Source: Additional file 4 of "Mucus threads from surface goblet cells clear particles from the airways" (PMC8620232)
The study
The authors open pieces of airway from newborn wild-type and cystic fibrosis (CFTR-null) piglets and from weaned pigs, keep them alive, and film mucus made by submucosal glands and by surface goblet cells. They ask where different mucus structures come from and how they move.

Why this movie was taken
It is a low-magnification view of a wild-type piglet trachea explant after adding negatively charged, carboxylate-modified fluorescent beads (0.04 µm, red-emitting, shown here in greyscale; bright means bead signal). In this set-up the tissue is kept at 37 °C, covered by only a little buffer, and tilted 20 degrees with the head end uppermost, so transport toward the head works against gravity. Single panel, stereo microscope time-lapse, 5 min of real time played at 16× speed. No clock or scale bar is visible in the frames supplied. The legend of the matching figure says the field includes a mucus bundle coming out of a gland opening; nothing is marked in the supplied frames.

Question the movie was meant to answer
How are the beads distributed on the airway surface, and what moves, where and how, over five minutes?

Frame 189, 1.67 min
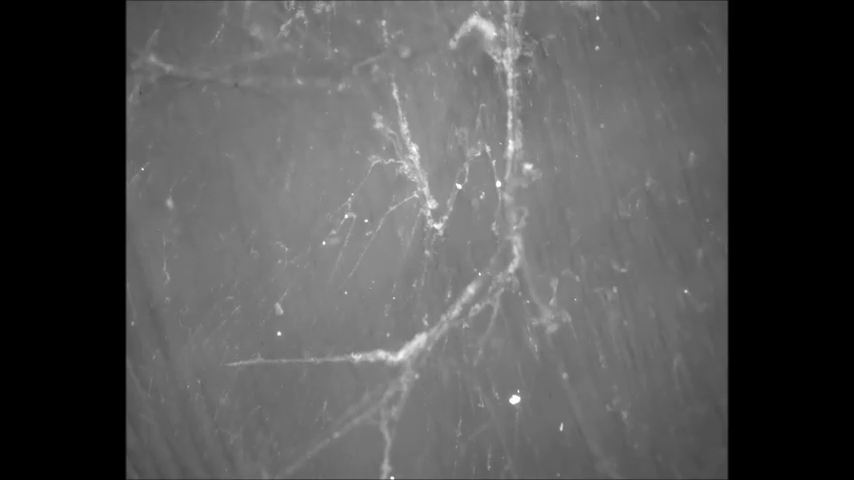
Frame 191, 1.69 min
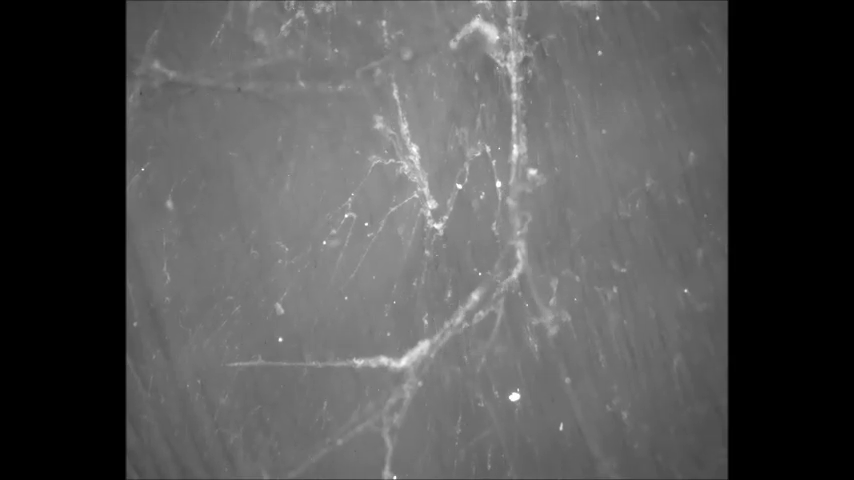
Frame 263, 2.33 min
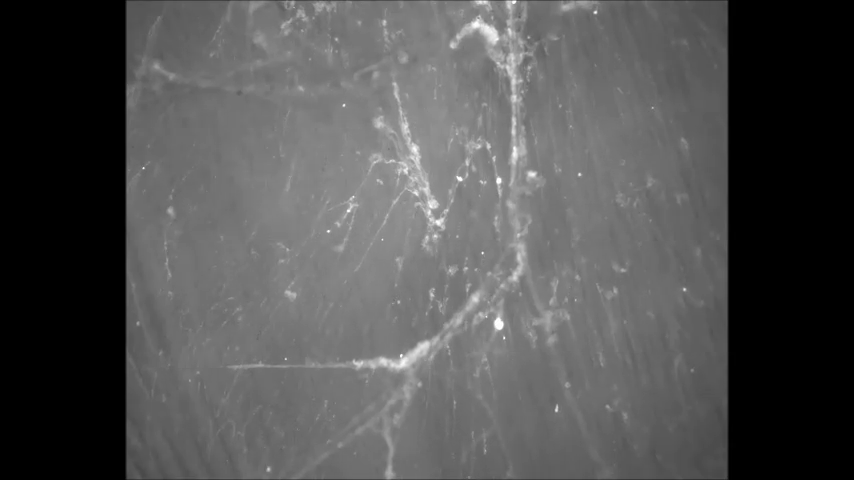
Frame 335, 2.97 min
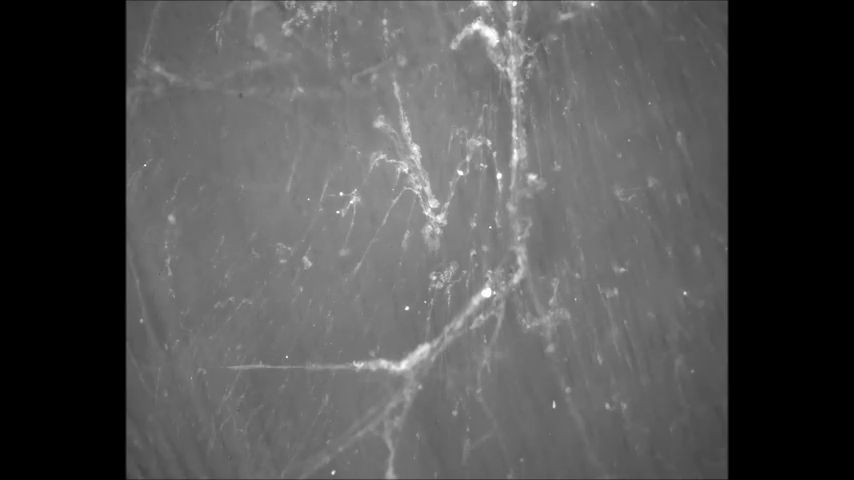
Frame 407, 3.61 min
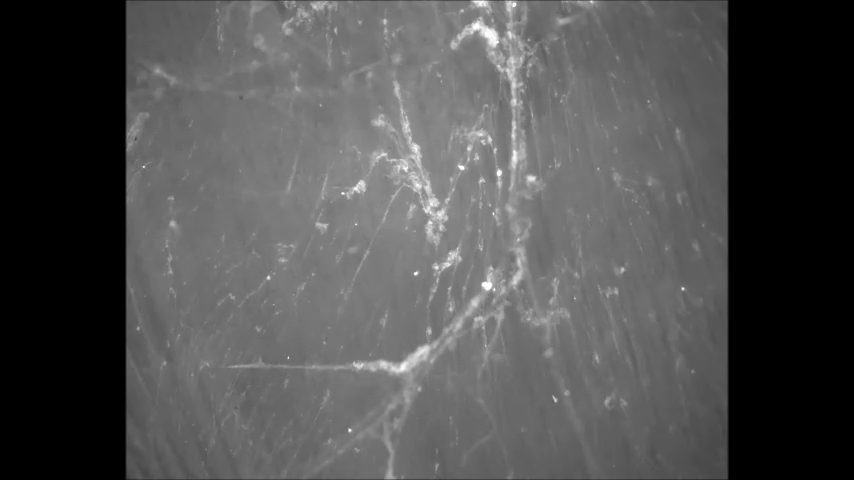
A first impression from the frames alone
Fine threads look drawn out from scattered fixed points on the surface: candidate goblet-cell threads. Frames: many separate, roughly parallel threads become visible over minutes. Several have a bulky, bead-rich downstream head and a thin upstream tail, and some heads slow while tails lengthen or stay taut. They are scattered over the sheet rather than spreading from one duct. Knowledge: goblet cells are scattered through this epithelium, and earlier piglet work found beads not colocalising with gland bundles. Inference: cilia may be pulling mucus out of individual goblet cells into threads that capture particles, a population distinct from the gland bundle. Progressive bead binding, delivery from upstream or a focus change could also make threads appear.

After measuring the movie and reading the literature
Bead-marked mucus threads appear; few visibly lengthen
Fine bead-marked mucus threads do show up across this piglet windpipe surface, and the paper already shows at high magnification that such threads come from surface goblet cells, but in this movie only 5 of 410 bead-mark pairs behave like a thread being pulled longer from a fixed point.

This movie cannot show which cells made the threads: nothing labels the mucus, and I estimate about 10 um per pixel for threads the authors define as under 2 um. The goblet-cell origin is nevertheless the source paper's title claim. There, beads and the UEA1 lectin mark the same threads, and Airyscan and electron microscopy show threads leaving secreting goblet cells. Earlier work from the group found that beads do not stain gland bundles.

What the first reader saw is partly right. Fine, roughly parallel threads become visible on both sides of the thick bundle; ridge area outside the bundles rises from 7.7% to 24.3%. Late in the film 189 of 201 slow-moving spots travel headward.

Lengthening from fixed points is not the rule here. Among 410 pairs of bead marks joined by a line, 5 had a fixed upstream mark and an advancing downstream one; 18 showed the reverse, material arriving behind a fixed head; 182 had both ends fixed. Sixty shortened and 13 lengthened. A looser test gave 60 against 144. Two threads may truly lengthen, each with a doubt attached.

How, then, do threads appear? Of 216 spots that were fixed at the end and first seen after frame 195, 178 were first seen close to their final place and 31 had come from below. Among 29 independent fixed lines, 8 brightened, 1 dimmed and 20 did not change, while lines shifted sideways showed 2 up and 2 down. So capture in place is a real but modest effect, and my earlier two examples of strong brightening are not typical. Faint ridges at the later positions were only slightly more common than chance at frame 261 (63% against 53%), so many threads were not simply waiting there to be labelled. Bead binding, added mucus and focus remain unseparated.

Other movies go against a general denial of lengthening. Additional file 3 gives 25 anchored pairs to 8, and file 7 gives 392 to 201, though by a looser test that also counts unrelated neighbours. Payout from fixed points may therefore occur and may differ between explants. Ciliary stretching is already described for strands anchored at gland ducts, and goblet-tethered threads are assumed in a published model.

Limits are tissue drift before frame 250, codec refreshes and pairs that share tracks. The finding is a known one, only partly visible here. What is left is a weak, field-dependent count of lengthening that would need labelled origins and beads added beforehand.

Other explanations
1. Threads drawn out of goblet cells during the film. For: two candidate threads; files 3 and 7; threads leaving goblet cells in the paper. Against: 5 of 410 pairs here, 60 shortened vs 13 lengthened. About 20% as the main cause here.
2. Delivery of finished threads from outside the field. For: 61 of 410 pairs move together, 18 arrive; 31 of 216 new fixed spots came from below. Against: 178 of 216 first seen in place. About 12% as the main cause.
3. Focus, clearing haze or compression. For: smooth sharpness rise, codec steps. Against: lateral controls show no brightening (2 up, 2 down of 29). About 8%.
4. Gland strands (a rival on origin, compatible with any of the above). For: cilia stretch gland-anchored, nanosphere-labelled strands in other pig work. Against: beads colocalise little with gland bundles, and UEA1 and beads mark the same threads. About 10% for an appreciable fraction.

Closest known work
PMC8620232 (opened; source and nearest): same claim of goblet-cell threads that collect beads and gather into assemblies; differs only in not counting lengthening versus arrival. PMC5596833 (opened, passages): same preparation; beads do not stain gland bundles, MUC5AC reaches from goblet cells to bundles; no thread growth filmed. PMC10661087 (opened, passages): goblet-tethered threads used as anchors in a model; growth not filmed. PMC9060506 (opened, passages): cilia stretch strands anchored at gland ducts, with recoil, in CF; different anchor. PMC13345036 (not opened, abstract start only): particle transport in newborn pig trachea.

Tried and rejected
Claim that fixed threads largely brighten in place: narrowed after counting, since 20 of 29 do not change and the two strong examples were hand-picked. Wake test: no effect, no positive control. Right-edge comet T5: tail appears with a codec refresh at about frame 300. Drift by template matching on low-texture patches: weak scores, discarded. First multi-movie pair test returned nothing; redone in checks. Some looser anchored pairs were unrelated neighbours or bundle edges on viewing. File 7 test hit the 500-spot cap in every sampled frame and required no joining line, so it is not comparable.

